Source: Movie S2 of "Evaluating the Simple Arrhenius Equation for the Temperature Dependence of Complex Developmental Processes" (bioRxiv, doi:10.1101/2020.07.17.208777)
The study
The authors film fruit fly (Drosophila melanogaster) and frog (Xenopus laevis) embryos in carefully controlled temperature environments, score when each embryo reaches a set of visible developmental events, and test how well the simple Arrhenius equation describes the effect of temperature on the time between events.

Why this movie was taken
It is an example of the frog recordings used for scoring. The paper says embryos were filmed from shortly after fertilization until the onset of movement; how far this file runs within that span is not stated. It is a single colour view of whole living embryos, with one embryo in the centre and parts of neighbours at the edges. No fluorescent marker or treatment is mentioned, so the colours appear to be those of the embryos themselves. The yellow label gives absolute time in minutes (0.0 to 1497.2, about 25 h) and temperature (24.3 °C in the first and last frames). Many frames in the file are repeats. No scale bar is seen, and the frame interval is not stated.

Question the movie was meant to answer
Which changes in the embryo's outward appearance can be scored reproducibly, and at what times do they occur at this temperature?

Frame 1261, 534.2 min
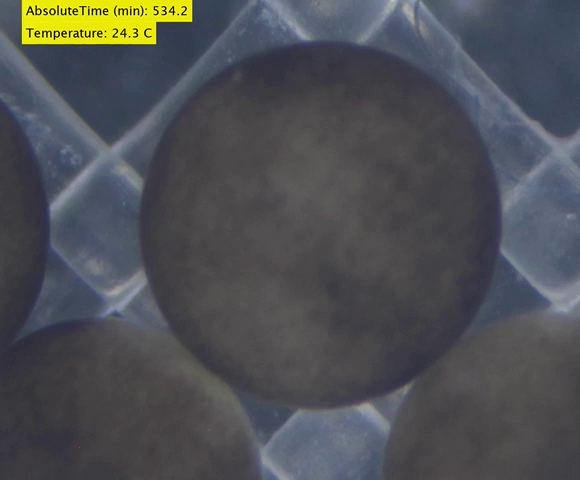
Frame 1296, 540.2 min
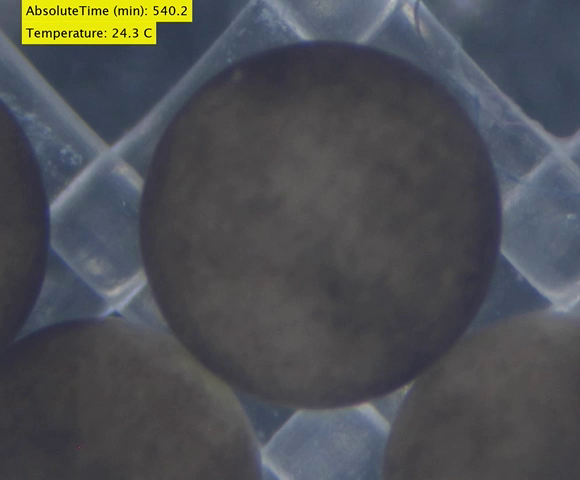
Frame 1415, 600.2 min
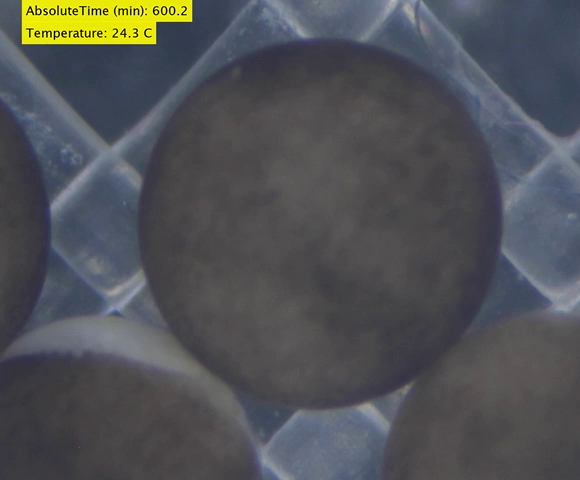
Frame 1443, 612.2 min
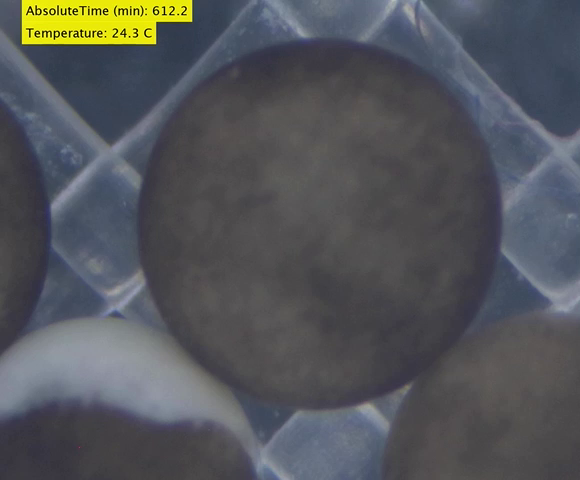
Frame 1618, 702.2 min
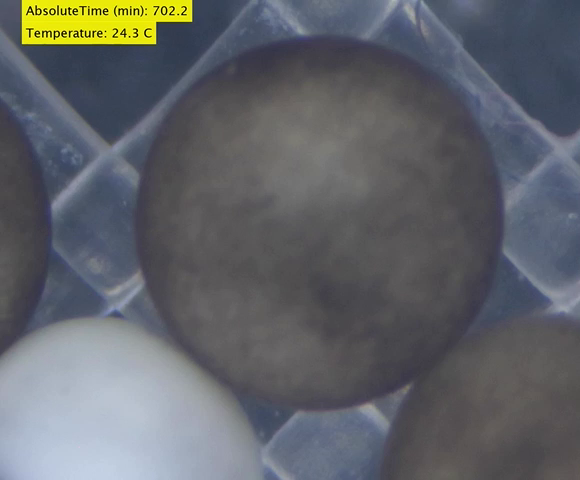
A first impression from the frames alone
One embryo abruptly loses its pigmented face to yolk soon after the scored start of gastrulation. Seen: the surface is almost fully pigmented at 552 min. A pale band appears by about 597-600 min, deepens greatly by 612 min, and most of the visible face is pale at 648 min. The outline stays round. The notes measured the border outrunning pigment marks ahead of it, with its speed falling after the first minutes, so a rigid roll is a poor explanation. Established: in Xenopus, damaged embryos can pass through cleavage and then die by a maternally programmed apoptosis near the onset of gastrulation. Inference: the central sibling's gastrulation was scored only about 60 min earlier, so this could be that checkpoint. A decelerating recoil of tense ectoderm, or exogastrulation, would also fit. The background mentions none of these.

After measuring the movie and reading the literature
One untreated frog embryo's dark skin suddenly withdraws
In one of the frog embryos filmed, about an hour after its neighbour was scored as starting gastrulation, the dark outer layer withdrew from the visible white surface within about an hour and the embryo showed no recovery, while the central and right-hand embryos developed normally; why is untested.

What caused this event cannot be tested in this movie: there is no marker of cell death, membranes or tension, and the side where it began was not filmed. What can be tested is what moved.

The lower-left embryo cleaves and becomes covered by pigmented cells like its neighbours. The central sibling is scored as beginning gastrulation at 537.2 min. At 594 min a pale sliver appears at the lower-left embryo's upper edge, and by 645-660 min nearly all its visible face is white. Siblings and mesh do not change with it, so lighting and splicing are not the reason. It happens in 1 of 3 embryos whose later fate can be judged; the central and right ones reach tailbud stages.

Healthy embryos turn inside their envelope, so turning was the ordinary rival. Between 594 and 615 min the border sweeps about 49 degrees, but the pigment pattern ahead turns only about 4; four of four artificial rotations were recovered. The match weakens in the last frames, and later ones cannot be tested.

The border slows. A decaying curve beat constant speed in 14 of 14 fits; a decaying curve plus a steady term was best in 10 and a simple decay in 4. I had first called it a steady front, and that was wrong. Slowing fits a damped recoil of a tense layer. Against whole-sheet recoil, pigment within about 25 pixels of the border moves with it while tissue 30 pixels or more ahead moves mostly 0-3 pixels per image (the nearest patches are edge-contaminated). The layer is therefore bunched, rolled or lost near its edge; which of these is not resolved. White texture behind it is nearly still at first but later also moves. Dark wisps remain and fade. Later the white face develops a cleft, bulges and becomes ragged, with no axis on the visible part.

Two families of cause remain. Mechanical release of the margin, including partial exogastrulation, fits the coherent slowing border; breaking that ring is known to prevent blastopore closure. Programmed cell death fits the stage: treated embryos can look normal until gastrulation and then lose attachment, and others dissociate from a local start and lyse in 0.1x medium, the strength used here.

The paper's Figures 1-4 and S1-S3 and its Methods do not show or mention it. About 9% of unirradiated embryos were abnormal in another study, so one failing embryo is ordinary. All that is left as new is a minute-scale record of one such failure, of low interest.

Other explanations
1) Rigid roll in the envelope: rejected for 594-615 min; later frames have too little pigment to test and the later motion of white texture would allow some turning then; about 5% for the whole event. 2) Damped recoil of tense ectoderm: NOT excluded. For: slowing in 14 of 14 fits, exponential alone best in 4 of 14, edge moves with border. Against: exponential plus steady term best in 10 of 14; strain confined near the border; recoil in published explants is within seconds. About 20%. 3) Exogastrulation: yolk exposed, later domes; hidden side unseen; about 20%. 4) Programmed cell death: stage fits; no marker; about 25%, part of the death share above. 5) Lighting, focus, splice or compression: siblings and mesh stable; under 1%. 6) Normal variation: not seen in the 2 comparable siblings, too few to give a rate.

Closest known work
All opened as passages, not in full. Nearest: PMC2176066: Wee1-overexpressing Xenopus look normal until about stage 10.5, then lose cell attachment, with caspase activity at stage 11. Same: stage and sudden failure after normal cleavage. Differs: injected, populations, no moving border in the passages. PMC2733083: excess-SAMDC embryos dissociate suddenly at the midblastula transition, starting locally, lysing in hypotonic 0.1x medium. Differs: injected, earlier, apoptosis shown. PMC12015645: X-rayed embryos show exogastrulation, non-gastrulation or death; on average 91% of unirradiated embryos were normal. Same: gastrula-stage failure; some untreated embryos fail. Differs: end-point counts. PMC5896886: breaking marginal-zone continuity causes failed involution and blastopore closure; elastic recoil in seconds. Differs: explants. PMC2683942: lost adhesion gives ectodermal lesions; injected. LEFT AS NEW: only the minute-scale record of the border in one untreated embryo.

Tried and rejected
Rejected: rigid rotation to 615 min, with synthetic controls; lighting and splice. WENT AGAINST MY EARLIER READING: I first called the border a fairly steady front; the fits show slowing in 14 of 14 and never favour constant speed, so recoil is kept as a live rival. Also against it: white texture 32-48 px behind the border moves 5-6 px per 3 min later on, so the exposed surface is not still. Discarded: tracks near the frame bottom saturated at y=461; small-window tracks lost marks or failed the backward check; a script that crashed. Not testable: the fly movie. Searches found no filmed match; they match titles and abstracts only.

